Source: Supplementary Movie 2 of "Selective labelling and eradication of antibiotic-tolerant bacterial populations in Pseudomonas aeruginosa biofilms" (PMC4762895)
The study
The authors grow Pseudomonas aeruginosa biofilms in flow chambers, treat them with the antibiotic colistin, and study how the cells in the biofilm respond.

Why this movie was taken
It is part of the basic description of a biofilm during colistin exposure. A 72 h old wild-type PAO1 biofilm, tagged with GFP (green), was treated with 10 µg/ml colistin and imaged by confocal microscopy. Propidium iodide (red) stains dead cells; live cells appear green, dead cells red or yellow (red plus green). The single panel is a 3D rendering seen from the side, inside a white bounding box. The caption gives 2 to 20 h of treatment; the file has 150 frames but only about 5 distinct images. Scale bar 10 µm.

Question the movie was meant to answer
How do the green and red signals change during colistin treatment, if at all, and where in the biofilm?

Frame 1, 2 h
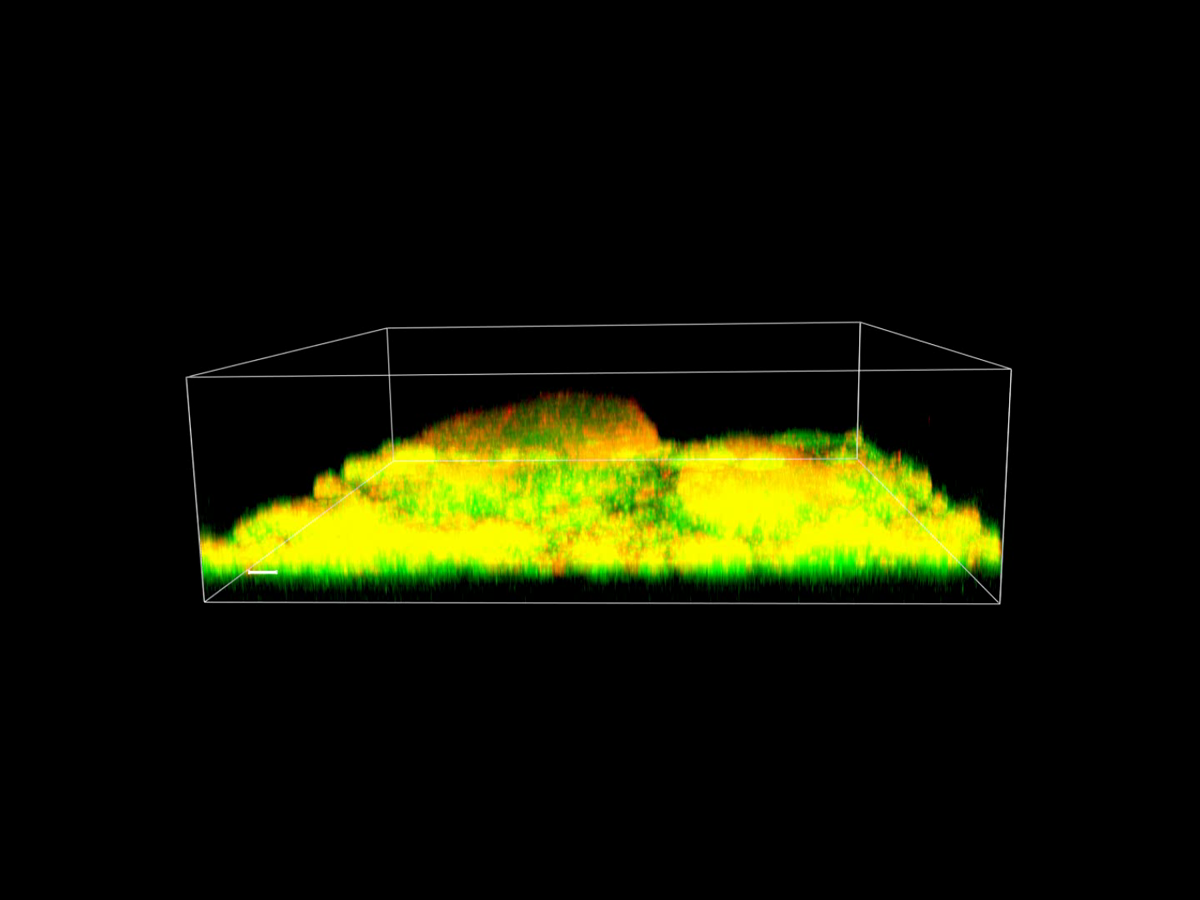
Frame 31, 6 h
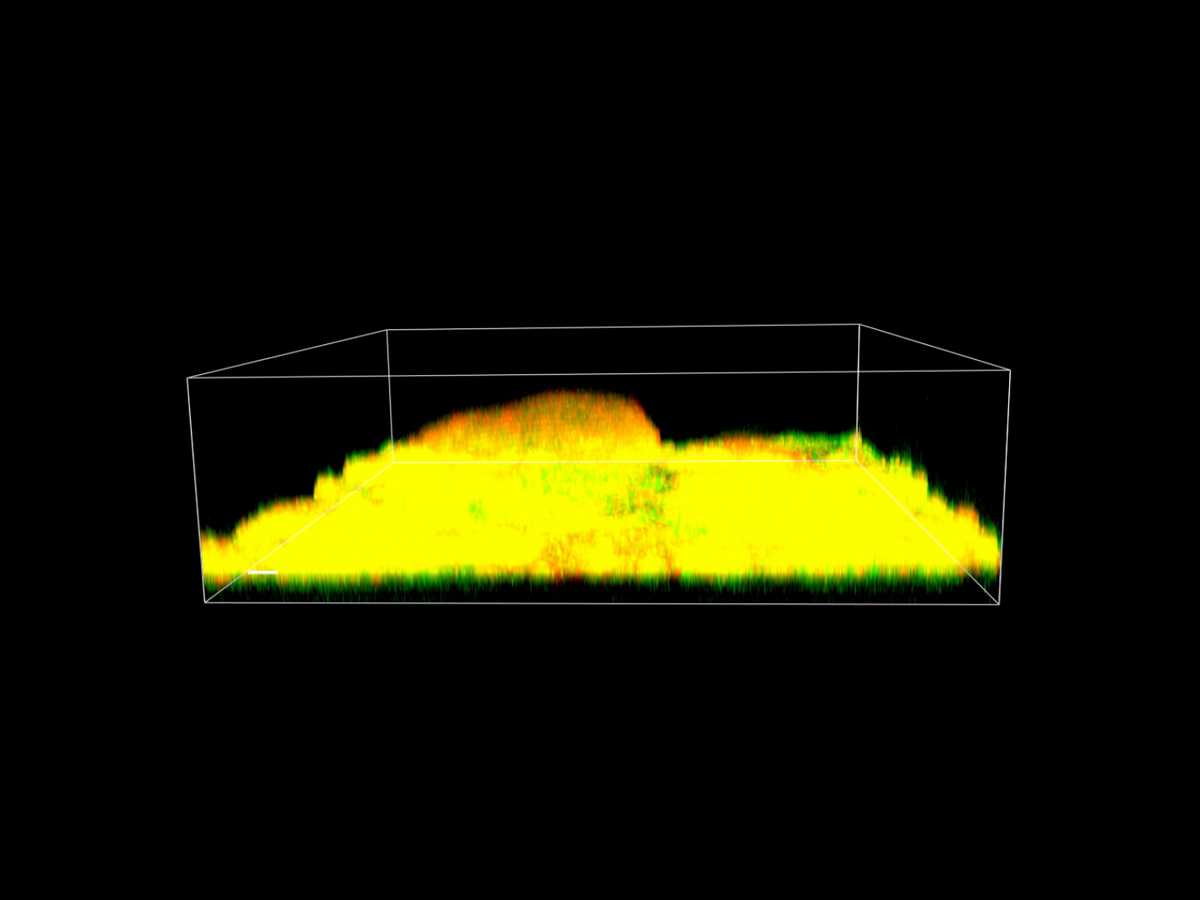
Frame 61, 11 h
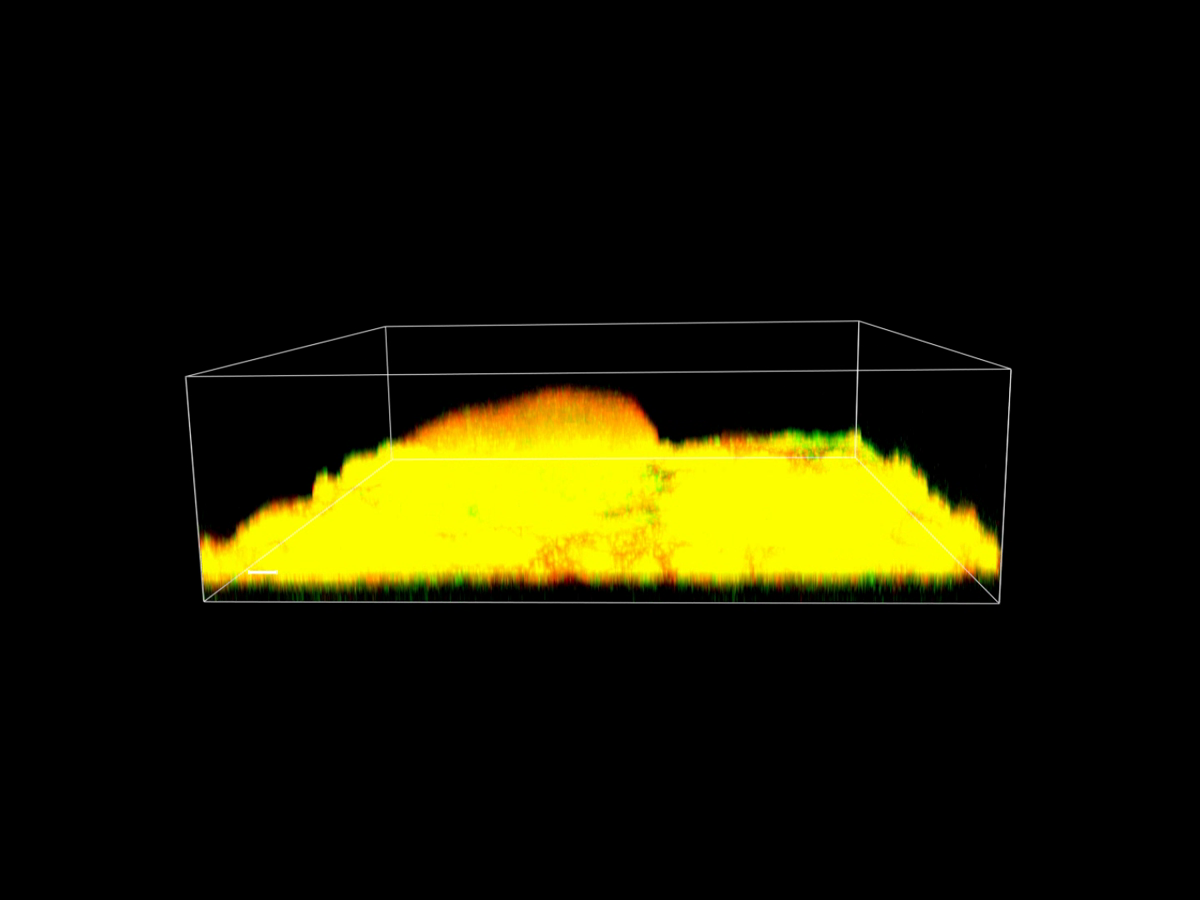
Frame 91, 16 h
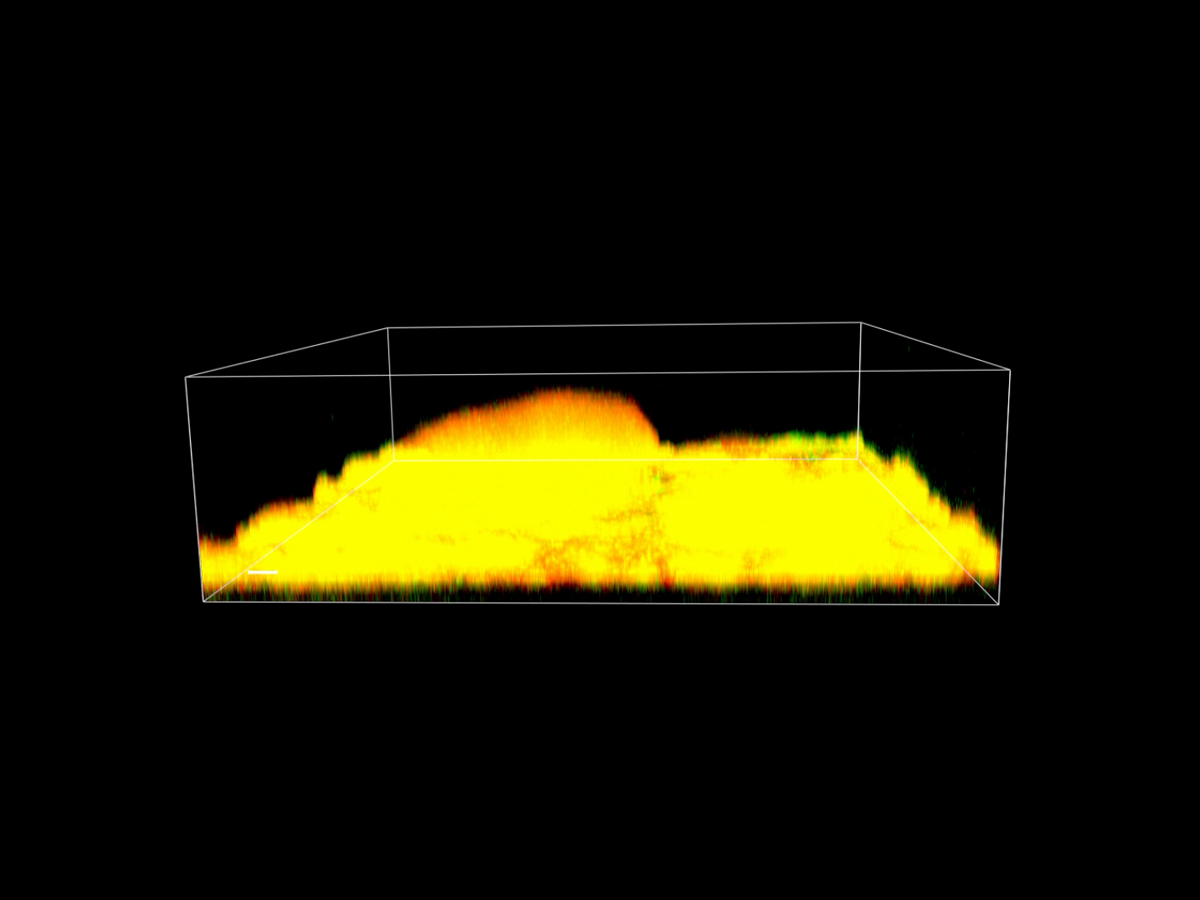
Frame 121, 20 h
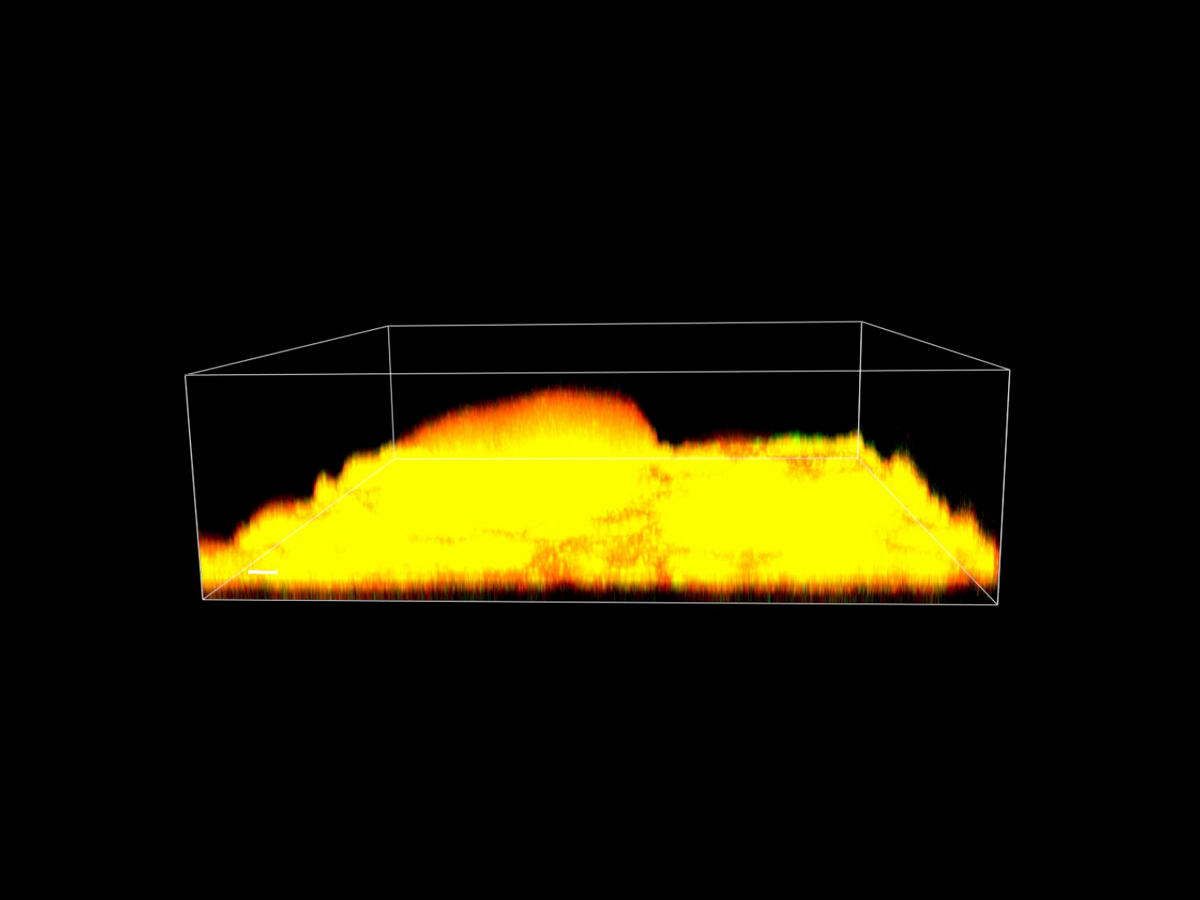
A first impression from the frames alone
A shrinking GFP-dominant remnant holds the same place for at least 9 h under colistin. Seen: after the mounds' bodies become double-positive, a GFP-dominant strip remains on these low colonies at 11 h, thins to a rim at 16 h and persists as small patches at 20 h, with no expansion. Inference: most of the strip was probably delayed casualties, but the last patches could hold a tolerant minority living on low, well-supplied colonies rather than on mound caps. Known from other P. aeruginosa biofilms: active cells can tolerate colistin through pmr-dependent lipid A modification and efflux. Edge blur in the GFP channel is the main rival explanation.

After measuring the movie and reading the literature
Last green corner fades, seeds no visible cluster
In one bacterial biofilm under the antibiotic colistin, a group of low colonies at the upstream far corner took up the dead-cell dye hours later than the rest, and none of the four growing clusters measured later arose there, so it looks more like slow dying than a refuge, although these projected images cannot rule out a few survivors.

The decisive tests cannot be run here: raw unsaturated sections, the 20-24 h gap, replicate chambers, or a death readout besides propidium iodide. What follows concerns one biofilm, rendered as five stills.

Under colistin this Pseudomonas aeruginosa biofilm changes from mostly GFP to GFP plus propidium iodide. The first reader noticed that low colonies at the far right stayed GFP-dominant longest. That is correct. Green-dominant pixels fall 1835, 933, 578, 350, 131. At 20 h, 37 of the 45 skyline columns where green still leads red lie in the strip, and 7 of 7 other segments are red-edged. The profile keeps its place (r about 0.8).

Movie 1 shows the same biofilm from above. Its top-right corner, where perspective places the strip, is the greenest of 45 tiles at 6 to 20 h, clearly at 11 and 16 h and only marginally at 6 and 20 h.

A uniform green halo is excluded by the red-led neighbours. But the final rim is about one pixel deep, roughly 0.6 micrometres, and nearly vanishes at a higher threshold, so it cannot show that propidium-free cells remain.

The strip mostly behaves like the rest, later: its red:green ratio climbs from 0.58 to 1.02 and the corner's red mean from 11 to 196. One result goes against this. The most persistent patch has ratios of 0.58, 0.49 and 0.57 at 11, 16 and 20 h, with no net conversion.

Do the patches seed the later clusters? Of four cluster sites measured after approximate registration, none is in the corner; they reach 15-34% green-dominant area while the corner stays below 1%. Two cautions. The corner does rise, from 0.09 to 0.76% over the last four stills, as scattered cells. And the four true cluster sites showed only 0-0.4% green at 20 h, so projected green does not reveal survivors, wherever they are.

The paper prints this field in Fig. 1a; the passages I read do not mention the strip. It places survivors at the substratum, and its pmr reporter is on in colony centres at 4 h. Uneven colistin killing within biofilms is known (PMC7481396). All that is left as new is the location of one late corner, with a weak upstream gradient as a lead.

Verdict: a real late-converting patch, most probably delayed casualties (about 70%); a tolerant remnant in place is about 15%. The delay is seen; death, its cause and any tolerance mechanism are untested.

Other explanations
1. Tolerant minority surviving in place (about 15%). FOR: same-place persistence; flat R/G in the best patch; a few green cells in the corner at 24-34 h. AGAINST: from above at 20 h the colony (x 505-605, y 4-24) has R 226-250 v G 147-215, with 0% green-dominant pixels in 3 of 4 blocks (1% in the fourth); remaining green is at its margin (19% in one block) and in the valley. No cluster there later. Continuity of cells from 20 to 24 h is untested.
2. Edge blur or weighting of the green channel as the main cause (about 10%). FOR: the 20 h lead is sub-resolution and nearly vanishes at threshold 150. AGAINST: a uniform green halo is excluded, since 7 of 7 other segments are red-led in the same still; the corner is also late from above. Blur may still explain why the final rim looks red-free.
3. Slow PI delivery or weak PI signal rather than slow death (about 5% as sole cause; cannot be separated, PI is the only readout). Starting GFP had near-zero weight in the lag fit, weakly against thickness alone, but GFP is partly saturated.
4. Display rescaling between stills: cannot give opposite-sign edges in adjacent segments of one still, but absolute intensities across stills, and especially between the 2-20 h and 24-34 h movies, may not be comparable.

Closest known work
Nearest: PMC4762895 (source, opened): same field and killing course; survivors at the substratum; transient pmr-linked tolerance. Left as new: only that one corner of this field converts later than the rest and does not become one of the four clusters measured.
PMC7481396 (review, opened by keyword): its table says colistin kills low-activity interior cells in flow-cell biofilms and ciprofloxacin or tetracycline the active upper cells. Same: spatially uneven colistin killing. Differs: interior v upper layer, not colony to colony.
PMC5654934 (opened by keyword): cites ciprofloxacin work with PI-visible death starting at 4-9 h at the periphery while the interior stayed active to 13 h. Same: staggered PI over hours. Differs: drug and pattern.
PMC13390480 (opened by keyword): PAO1 biofilm subpopulations under colistin by single-cell RNA; no matching time-lapse passage found.
Haagensen 2007, the pmr-gfp reference in the supplement, was not found by search; a PMC number tried from memory was not in the collection. Not read.

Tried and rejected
Uniform green blur or display gain as the full cause: rejected by opposite-sign edges in one still. Strip as seed of later clusters: not supported, 0 of 4 measured sites. Registration of Movie 1 to Movie 3 is approximate (best correlation 0.64, shift about 40 and 8 of 640 px). Thickness as driver: near-zero weight of starting GFP, but saturated. Strip depth: placed at the back right by box perspective only. Matching single 20 h side-view patches to top-view pixels: not reliable. Same-pixel overlap from 16 to 20 h in the corner, 3.25 times chance, was maximised over small shifts and is only supportive.

